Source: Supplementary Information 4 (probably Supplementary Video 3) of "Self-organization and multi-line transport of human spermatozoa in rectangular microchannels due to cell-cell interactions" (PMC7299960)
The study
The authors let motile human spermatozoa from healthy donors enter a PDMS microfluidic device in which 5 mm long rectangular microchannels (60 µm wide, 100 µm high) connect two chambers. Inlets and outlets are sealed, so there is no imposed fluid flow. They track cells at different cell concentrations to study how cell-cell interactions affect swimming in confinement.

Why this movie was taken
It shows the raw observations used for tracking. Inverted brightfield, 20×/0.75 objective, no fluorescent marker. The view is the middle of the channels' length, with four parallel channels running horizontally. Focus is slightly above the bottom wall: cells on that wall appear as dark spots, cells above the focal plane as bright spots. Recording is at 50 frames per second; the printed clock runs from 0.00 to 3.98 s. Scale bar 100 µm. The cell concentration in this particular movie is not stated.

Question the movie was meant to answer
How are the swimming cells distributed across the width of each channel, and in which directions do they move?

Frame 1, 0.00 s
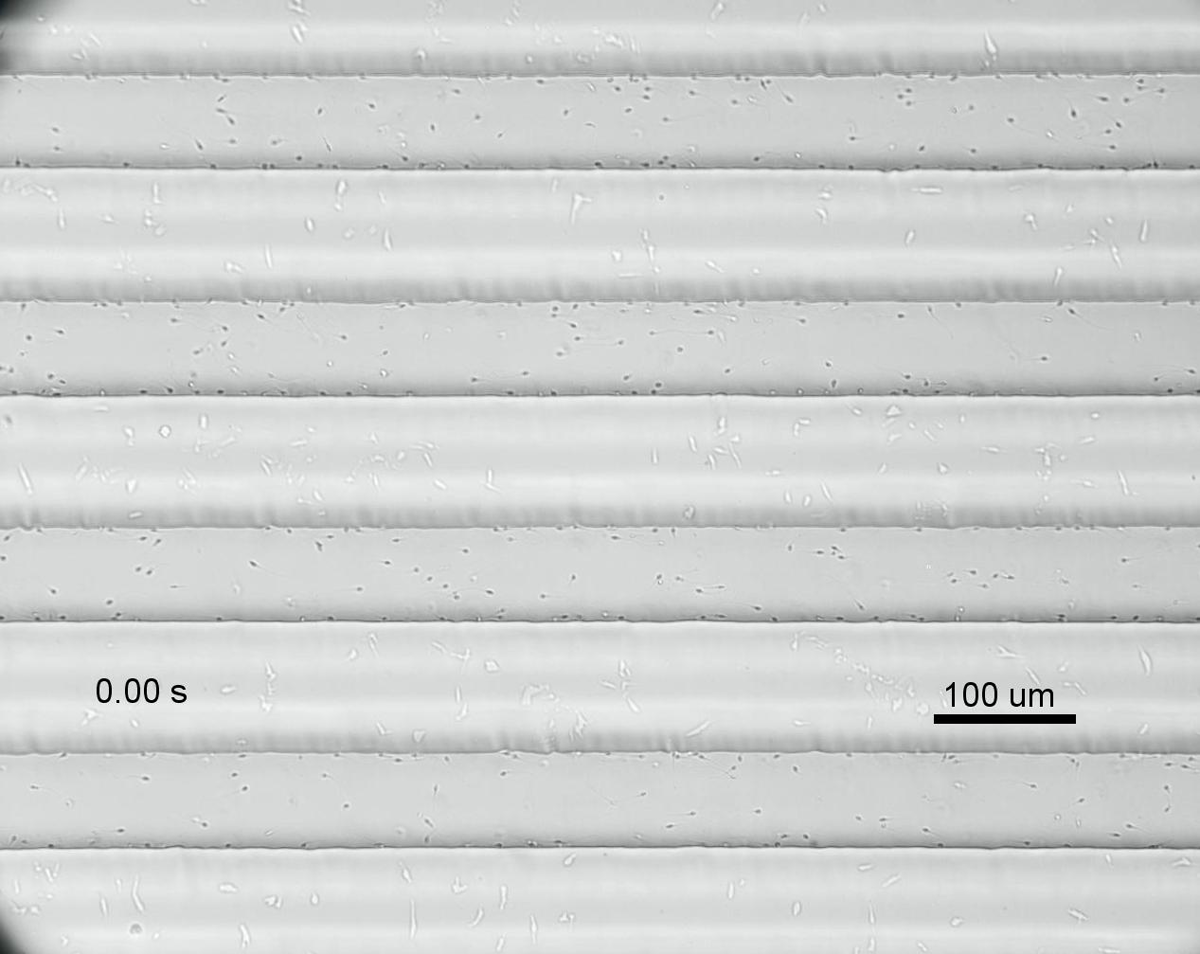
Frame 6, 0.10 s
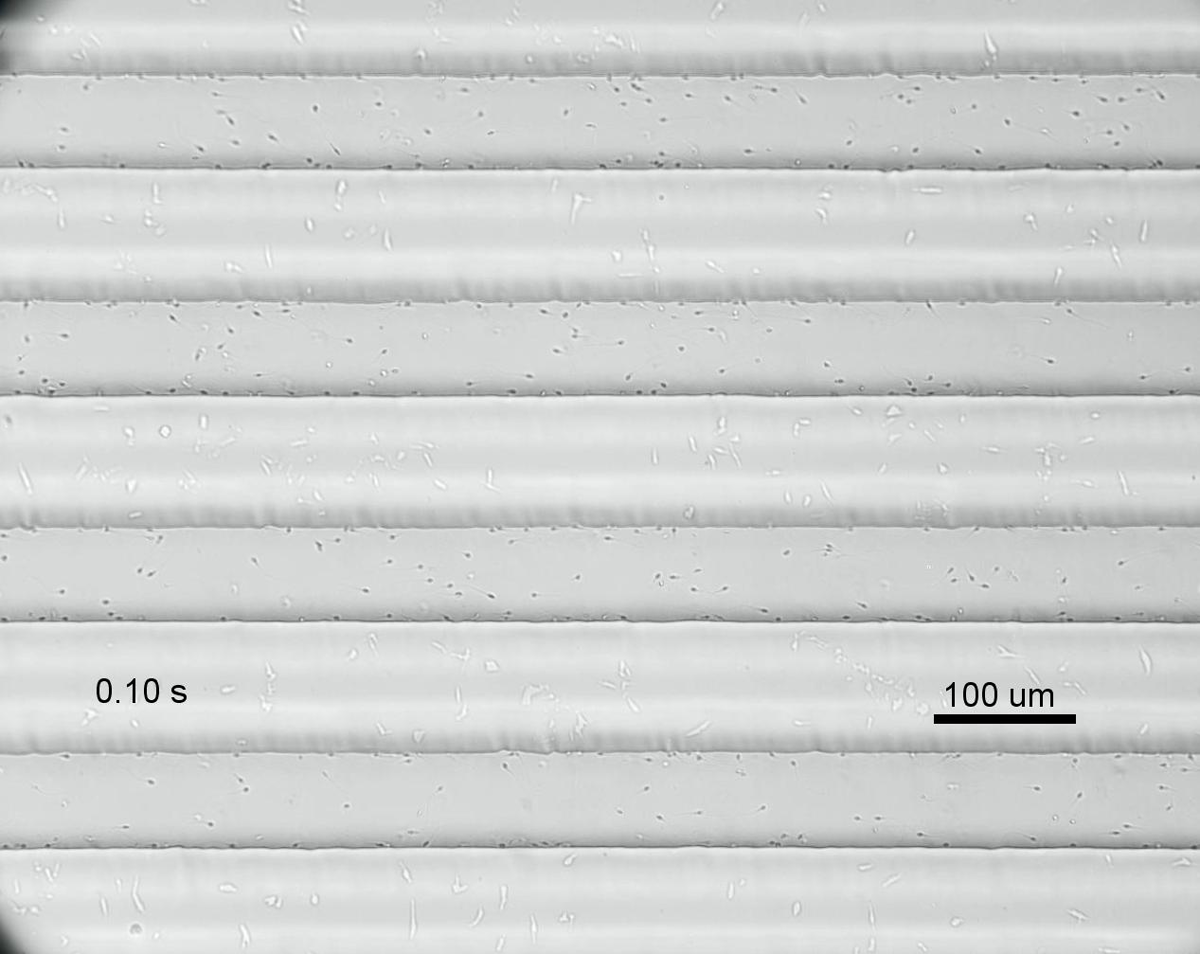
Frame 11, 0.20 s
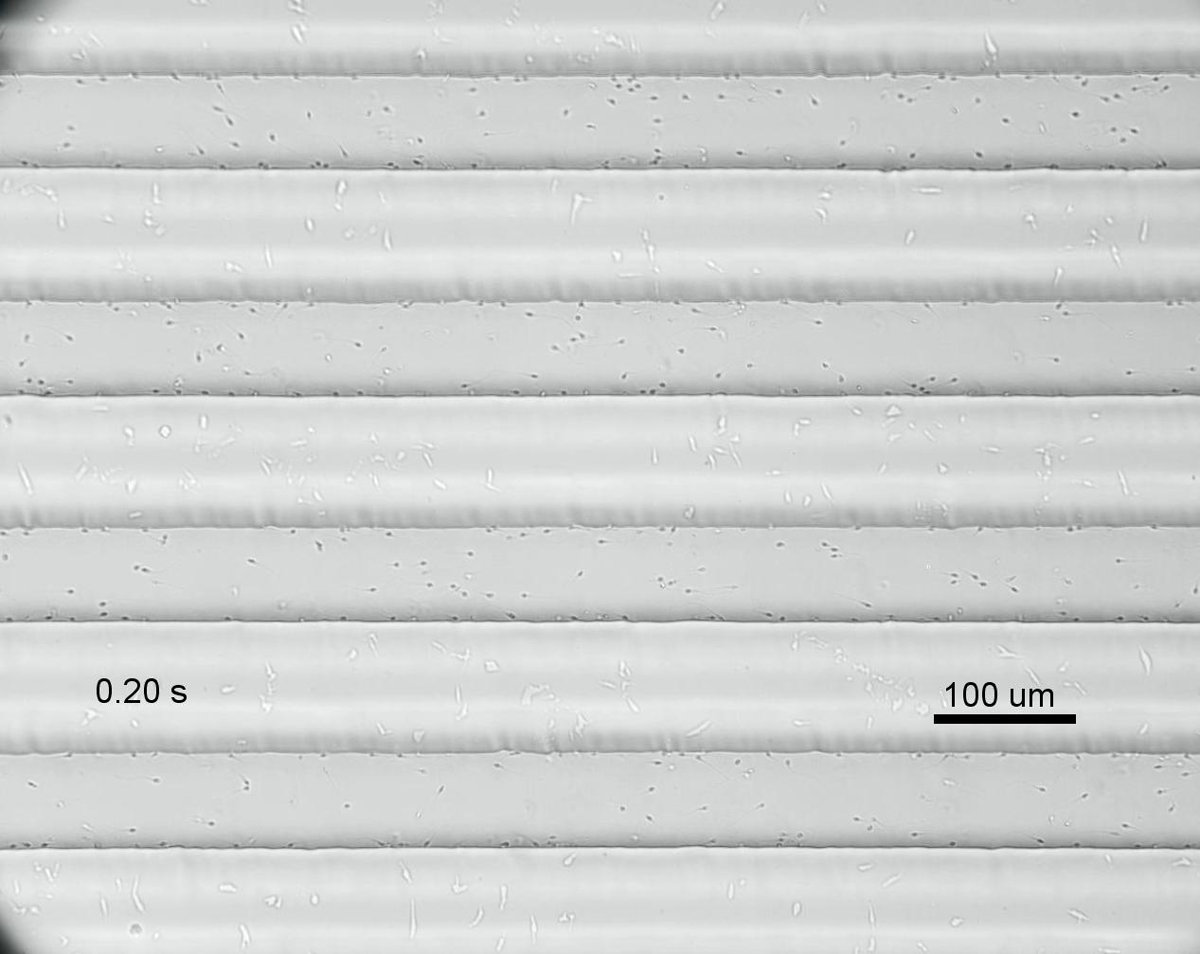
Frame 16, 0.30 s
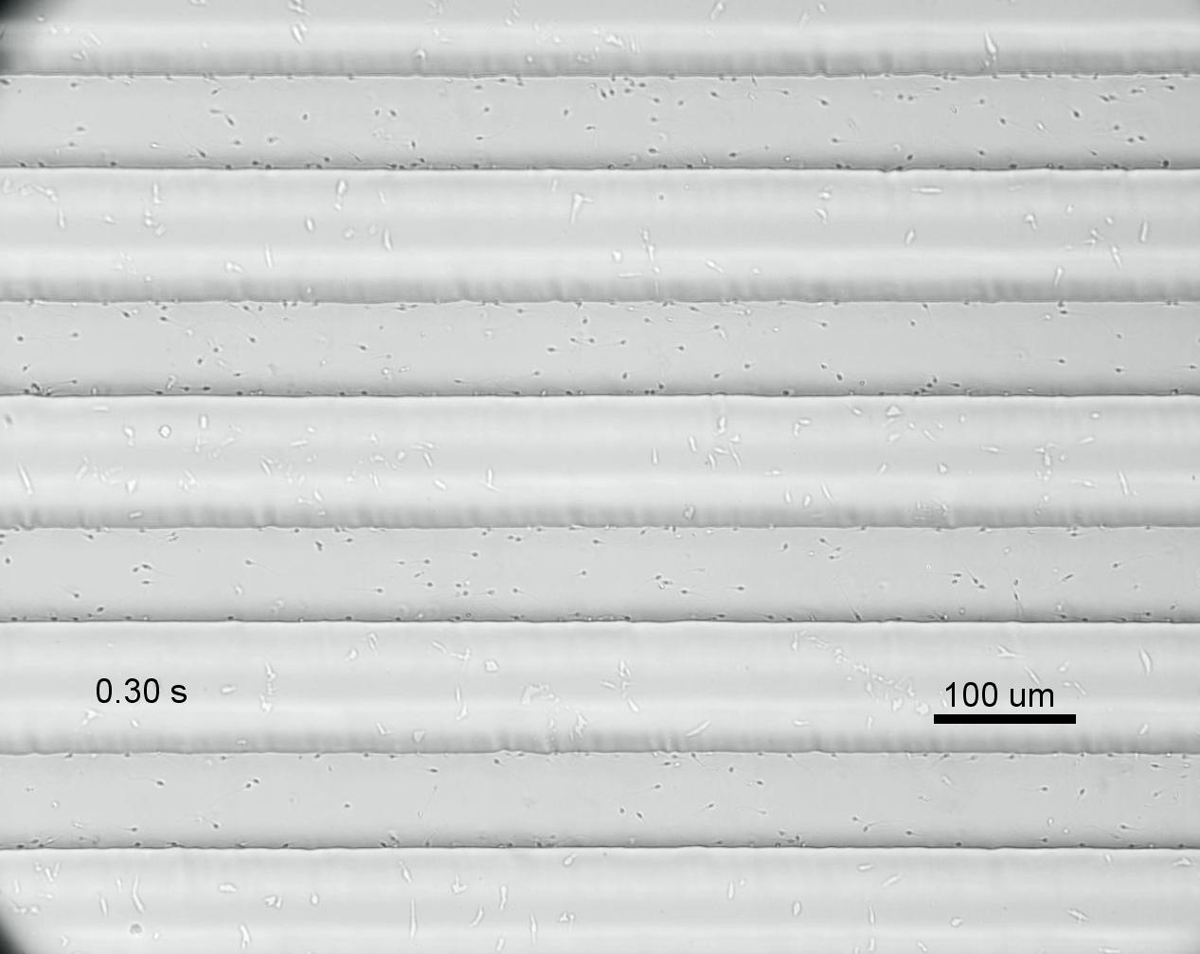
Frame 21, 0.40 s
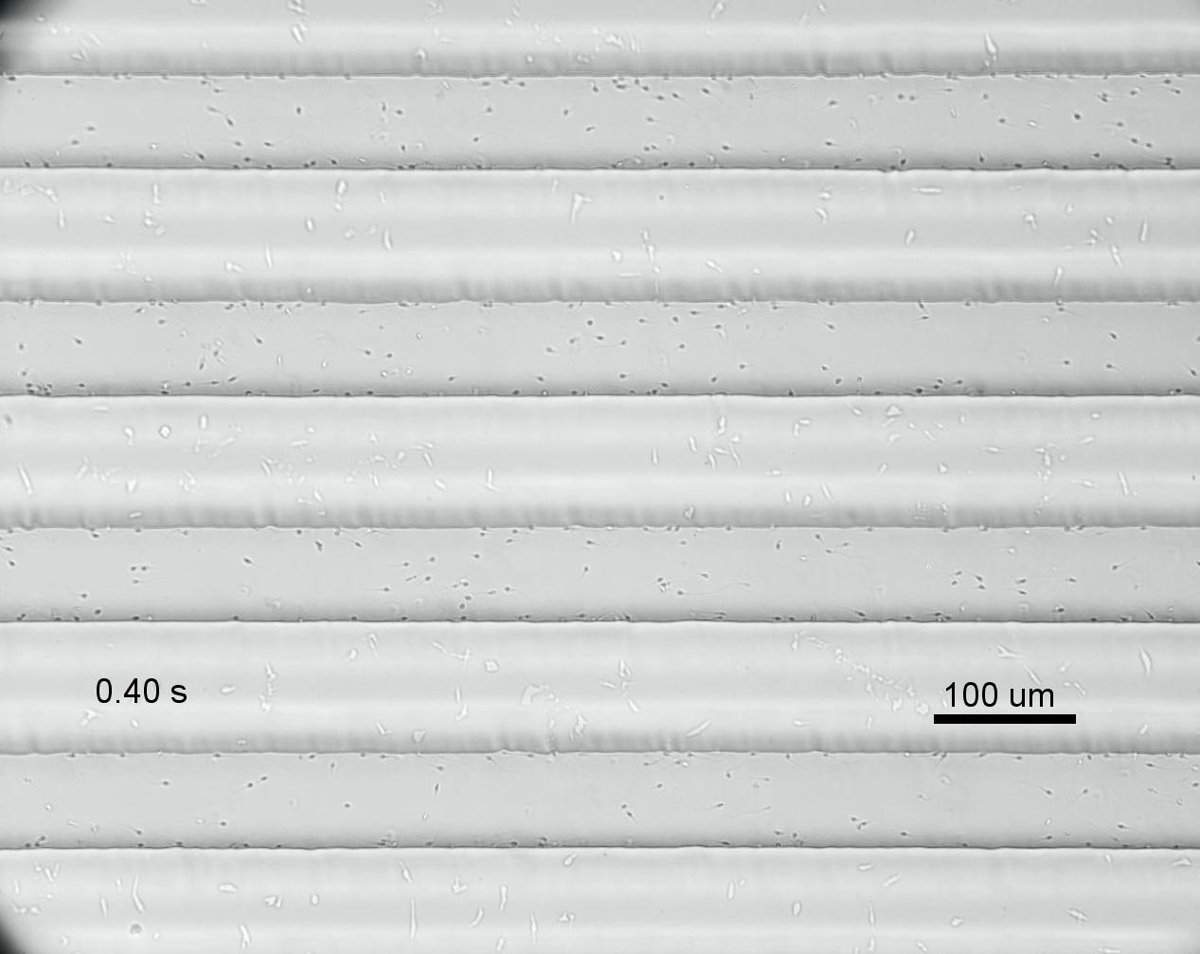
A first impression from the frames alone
Wall-following sperm are handed: about three quarters keep the wall on the same side, so facing walls carry opposite streams. Seen (counts in the notes): 73-76% of moving wall cells keep the wall on their right as displayed at 0.00, 1.06, 2.56 and 3.98 s, while interior cells are nearly balanced. Opposite majority streams on the two walls of one channel exclude bulk flow and a simple longitudinal cue such as one chamber attracting the cells. Established: walls attract sperm, and human sperm heads roll with a conserved chirality, but wall attraction alone gives no preferred hand. Inference: a rolling, chiral swimmer in a floor-wall corner is pressed into one wall and peeled off the other. The background describes no such bias. Its absolute hand is unknown because the image may be mirrored.

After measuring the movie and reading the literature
Crowded sperm keep the wall on their right
In this movie about three quarters of the moving human sperm tracked at the channel side walls (212 of 289 long tracks) keep the wall on their displayed right, so facing walls mostly carry opposite streams; this is real, and it is the main result the source paper already reports.

Human sperm gather in the corners of these channels, and in this movie most of the corners have a direction. I tracked dark heads through all 200 frames. Of moving cells within 6 um of a side wall, 212 of 289 long tracks (73%; 64-81% when whole walls are resampled) keep the wall on their displayed right. Snapshots at the first reader's four times give 73-75%. Upper walls run mainly leftward and lower walls mainly rightward, visible in raw kymographs, and interior cells are balanced. The bias is not on all eight walls: the lower wall of channel 4 gives 14 of 33.

Opposite streams in one channel rule out bulk flow or attraction to one chamber. The other movies fit a density effect without proving it: 115 of 130 at about 1.1 n0, and 13 of 23 at about 0.2 n0, too few to exclude a bias.

What causes the bias is not seen. Turning type cannot be read from these heads. I could measure exchange with the wall. In the main movie left-keeping cells leave it more often (35 exits in 185 s vs 34 in 522 s). A strict count that removes likely track swaps leaves 15 vs 16, still significant (p=0.007). Such exits usually follow a close approach: 34 of 35, against 244 of 314 random times. Against a simple eviction story, the strict difference vanishes statistically in movie 3 (1 vs 1 exits), right-keeping exits show no significant neighbour excess, and entries to the wall also favour right-keeping cells (38 vs 19).

The source paper reports the bias as its main result: cells prefer the right corner relative to their direction, drawn in Fig. 1b, shown in Fig. 2a,b, plotted against concentration in Fig. 2c and as velocities in Fig. 3b. It proposes that encounters push left-turning cells out of corners. It already compares this with E. coli. The supplementary histograms could not be opened; only their captions were read.

The first reader's observation is right apart from the exceptional wall. Its mechanism is partly supported: some chirality must choose the hand, but a lone rolling swimmer should show the bias uncrowded, and the paper's low-density data say otherwise. Its ceiling test cannot be done here. Nothing in this movie goes materially beyond the published account.

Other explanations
1. Pure single-cell chirality, no neighbours needed (about 20%). For: some chirality must pick right over left; entries are also biased (38 vs 19); E. coli shows right-hand swimming (as stated by the source). Against: the paper's about 0% enrichment at about 0.4 n0; movie 2 (13/23) cannot decide.
2. Sorting at the channel mouth (about 10%, may add). For: cells enter from chamber floors. Against: exit rates within the channel differ. Not testable in a mid-channel view.
3. Bulk flow or attraction to one chamber (under 1%): opposite streams in one channel and a balanced interior.
4. Detection or lighting artefact, since upper and lower edges look different (under 2%): raw kymographs show the streams on both edges; the sparse movie gives both directions on both edges.
5. Mirrored image: would flip the absolute hand, not the bias; the paper also states right.

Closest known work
PMC7299960 (the source, opened in full): same result, hand, device and proposed mechanism. What is left over is only a per-second, in-channel exit rate by hand, which it does not give; it infers instability from turning after the channel end.
PMC4876399 (passages opened; bull sperm in corners): corner accumulation; no hand in the passages I found.
PMC13078776 (passages opened; E. coli in lanes): right-hand swimming from surface chirality, in bacteria.
PMC4031982 (passages opened; sperm rheotaxis): transverse drift from beat chirality, under flow.
DiLuzio 2005, E. coli on the right-hand side: not opened, known from citations in these papers.

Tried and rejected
Bright tracks as a ceiling-corner test: not usable. Bright wall traces largely parallel the dark ones, as halos of in-focus heads would, and long bright tracks are few (17/26 main, 24/32 movie 3, 8/19 movie 2), so height is unknown. The reader's ceiling prediction is untested.
Four-lane inner counter-streams: my velocity profile shows the two wall streams but is too noisy between them to confirm or refute the inner lanes.
Half-channel enrichment (main 31-32%; movie 3 58-82%; movie 2 0-13%) comes from one movie per density; movie 3 lies well above the paper's average at about 1.1 n0 (roughly 7-14%) and movie 2 is near zero. My densities count dark tracks only.
Exit rates in movies 2 and 3: too few strict events.

